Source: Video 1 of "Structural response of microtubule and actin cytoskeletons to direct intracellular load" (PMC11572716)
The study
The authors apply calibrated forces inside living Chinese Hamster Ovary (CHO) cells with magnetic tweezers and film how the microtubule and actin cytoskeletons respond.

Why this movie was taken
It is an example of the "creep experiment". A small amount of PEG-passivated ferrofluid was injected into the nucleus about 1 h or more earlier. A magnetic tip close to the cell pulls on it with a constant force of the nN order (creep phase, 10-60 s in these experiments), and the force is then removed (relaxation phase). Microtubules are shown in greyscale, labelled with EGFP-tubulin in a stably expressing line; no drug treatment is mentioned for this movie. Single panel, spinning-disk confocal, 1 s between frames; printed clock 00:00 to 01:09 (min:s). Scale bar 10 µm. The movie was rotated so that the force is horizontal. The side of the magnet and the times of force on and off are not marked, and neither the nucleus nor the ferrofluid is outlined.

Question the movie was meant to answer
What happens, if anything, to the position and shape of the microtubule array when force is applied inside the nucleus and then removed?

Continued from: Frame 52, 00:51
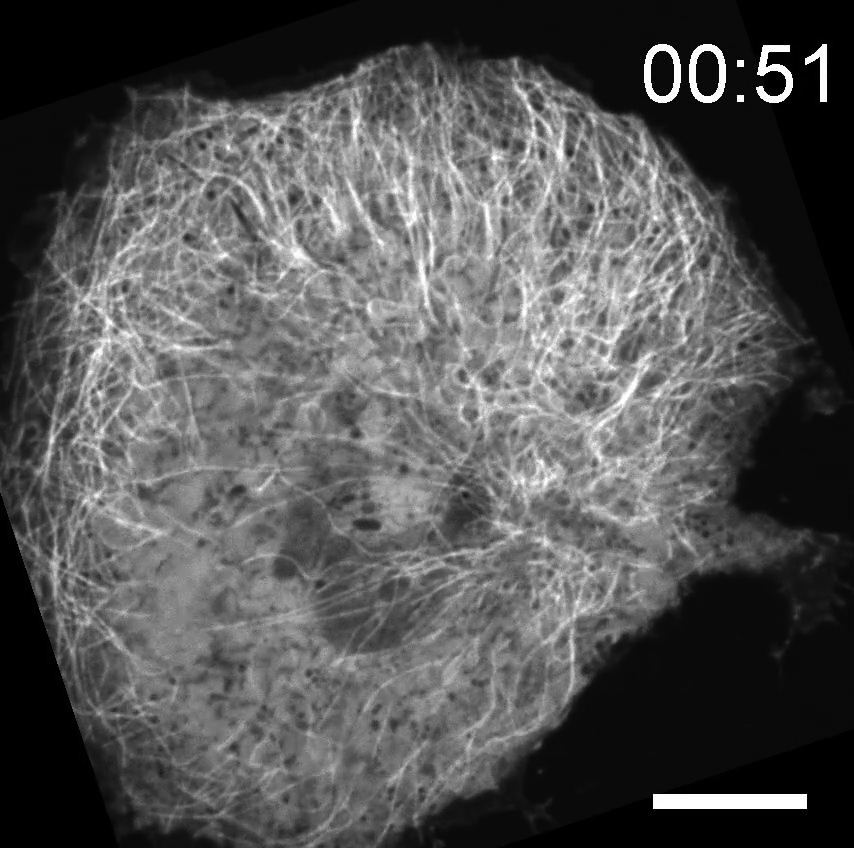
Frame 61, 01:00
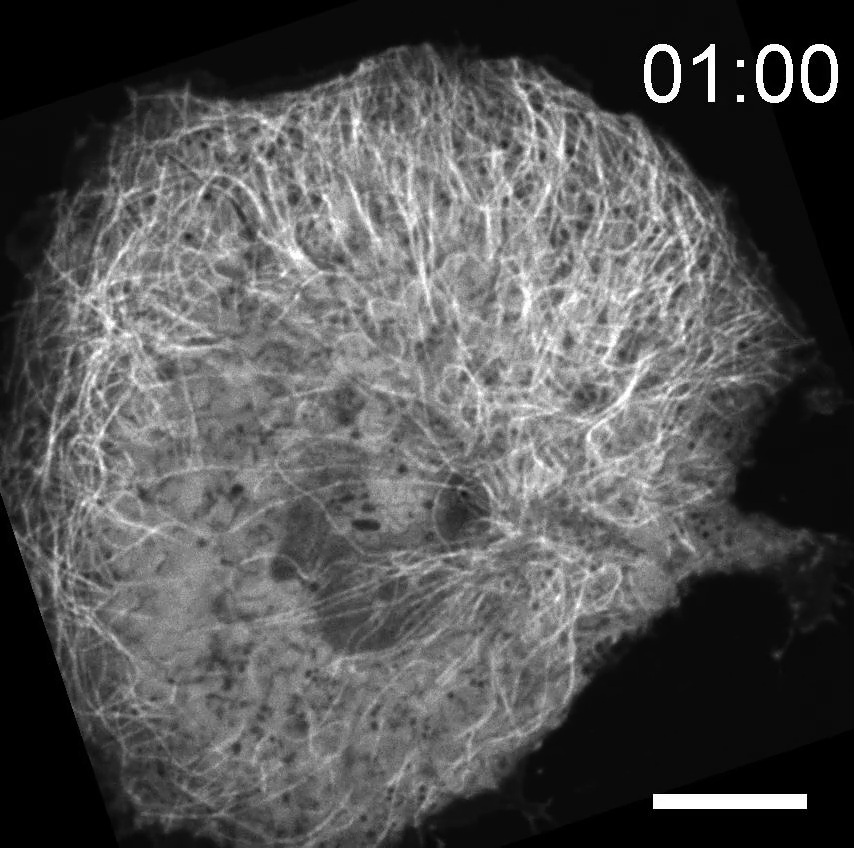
The nucleus has almost reached a new resting position, still well short of where it started. Its inner dark spots hardly move in these 9 s, and the round body at the trailing margin retreats by only 0.2 µm or so. Close to half of the crept distance remains in the trailing border and spots, as expected if the nucleus and its surroundings flowed or rearranged under load instead of only stretching.

Shape keeps recovering slowly. The dark zone at the leading end rounds up, mostly after 00:56, and a microtubule now curves around its trailing side. A rounded, tubulin-excluding body, perhaps a nuclear lobe or the ferrofluid, is probably settling into this slice. The bright area continues to fade, from about 1.4 to 1.2 times the nearby cytoplasm, so the putative fold is probably emptying or leaving the slice.

Microtubules stay more mobile than the nucleus: a kinked filament at its trailing flank smooths into a hook, several of the fan filaments fade, and the bright tangle ahead loosens into short wavy strands while a new loop forms nearby. Motor forces, polymer turnover and focal shifts could all contribute. The wider array keeps its arrangement.

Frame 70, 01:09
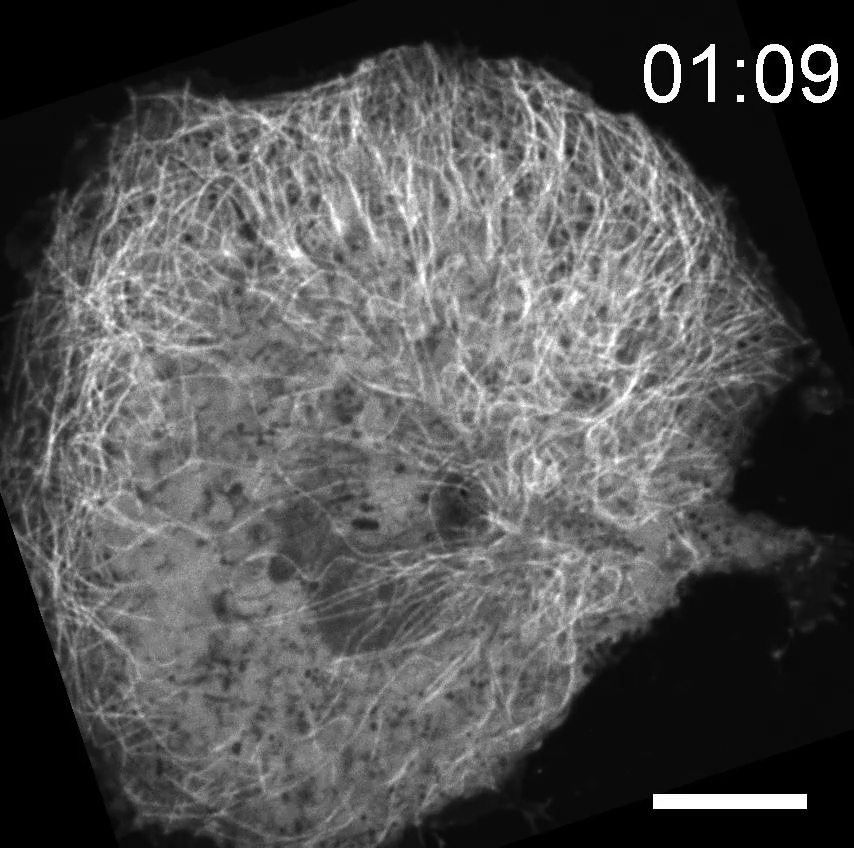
The nucleus has settled, so about 37 s of relaxation after a roughly 21 s pull ends without a full return. Its inner dark spots stay put within about 0.1 µm, while the round body at the trailing margin and the dark zone at the leading end slip back only about 0.2 to 0.3 µm. The response is therefore viscoelastic: a fast elastic recoil, a slow tail and a residual displacement. Nuclear parts moved unequally and the slice changed, so no single recovery value describes the whole nucleus.

The tubulin-bright area narrows and dims until it is hardly brighter than ordinary cytoplasm, so the putative fold has probably almost emptied, although tilting could also explain this.

Microtubules keep remodelling around the nearly still nucleus. The hook at its trailing flank persists while its arms shift slightly, and filaments beyond the leading end stay curled, probably from motor forces and turnover. The S-shaped microtubule again wraps the round body at the nuclear margin, but over 2 µm forward of where it did so at the start. The array is not visibly torn. Microtubules 8 to 15 µm behind the nucleus now lie within about 0.2 µm of their starting positions, so the lasting deformation is concentrated around the nucleus even though the pull itself was felt much farther away.

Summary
In this interphase cell, microtubules radiate from a probable centrosome beside the nucleus, so a load inside the nucleus can reach them by pushing, through linkages or through the shared cytoplasm. From 00:00 to 00:10 the nucleus holds still while single microtubules bend, probably under motor forces. From about 00:11 the nucleus creeps toward the short cell extension, so force is probably on; the authors' displacement map of this same creep experiment also starts at 00:10. By 00:31 its trailing border has advanced roughly 4.5 µm, but the dark spots within its outline only about 1.8 µm, and its outline in the slice has shrunk by more than half, so the nucleus deforms and probably tilts as well as sliding. Microtubules between nucleus and centrosome crumple by 00:15, and the array ahead crowds into curls by 00:31. The rest of the array follows weakly: about 0.5 µm at 8 to 15 µm behind the nucleus and 0.3 µm near the far side, with almost nothing at the rim ahead. Everything recoils abruptly at 00:31 to 00:32, presumably as force is removed, then more slowly. By 01:09 border and spots have recovered a little over half their travel. This fits a viscoelastic interior: quick elastic recoil, slow relaxation and residual displacement.

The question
Force inside the nucleus shifts and reshapes the microtubule array over most of the cell, with a long-range displacement that weakens with distance. Its focus moves forward by roughly 1 µm (00:10 to 00:15), nearby filaments buckle, and by 00:31 the radial pattern there is lost or out of focus. After release, convergence is visible again at 00:42. At 01:09 filaments converge roughly 1.4 µm forward of the original focus, curls and bends remain, and the nucleus stays displaced, while microtubules 8 to 15 µm behind the nucleus have recovered about two thirds of their shift. The movie answers clearly that the array moves and deforms under load and recovers only in part. How far the focus itself recovers is unclear: force times are inferred, the focus is lost mid-pull, and one slice confuses motion with refocusing.

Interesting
First, the tubulin-bright area may be a cytoplasmic pocket indenting the nucleus. A paler patch with dark spots is already there at 00:00; during the pull a brighter area grows beside it, to about 1.6 times the nearby cytoplasm, and by 01:09 has faded almost to cytoplasmic level. The spots may therefore be organelles at the pocket's edge. Ordinary cytoplasm should not outshine its surroundings unless it is poor in organelles or thicker there. Low to moderate confidence; z-stacks with lamin and membrane labels would test it.

Second, the dark patch may report the ferrofluid. It is far darker than the nucleoplasm at 00:00, moves forward and vanishes from the slice within a few seconds of the onset, and a similar dark zone reappears after release, ending about 3.4 µm forward of the first. That lag would mean the probe itself recovers little. Low to moderate confidence, because continuity is lost for about 20 s; a labelled ferrofluid would settle it.

Third, at least one microtubule seems held by the nucleus. The S-shaped filament at the trailing margin keeps its outer end in place while its inner bend travels about 3 µm with the border, then partly returns with it. The bundle over the nucleus hardly shifts sideways, but lies too close to the line of pull to show sliding. Local tethering or simple contact could explain the first; low to moderate confidence. Photoactivated tubulin alongside a nuclear envelope marker, with LINC disruption, would distinguish these.

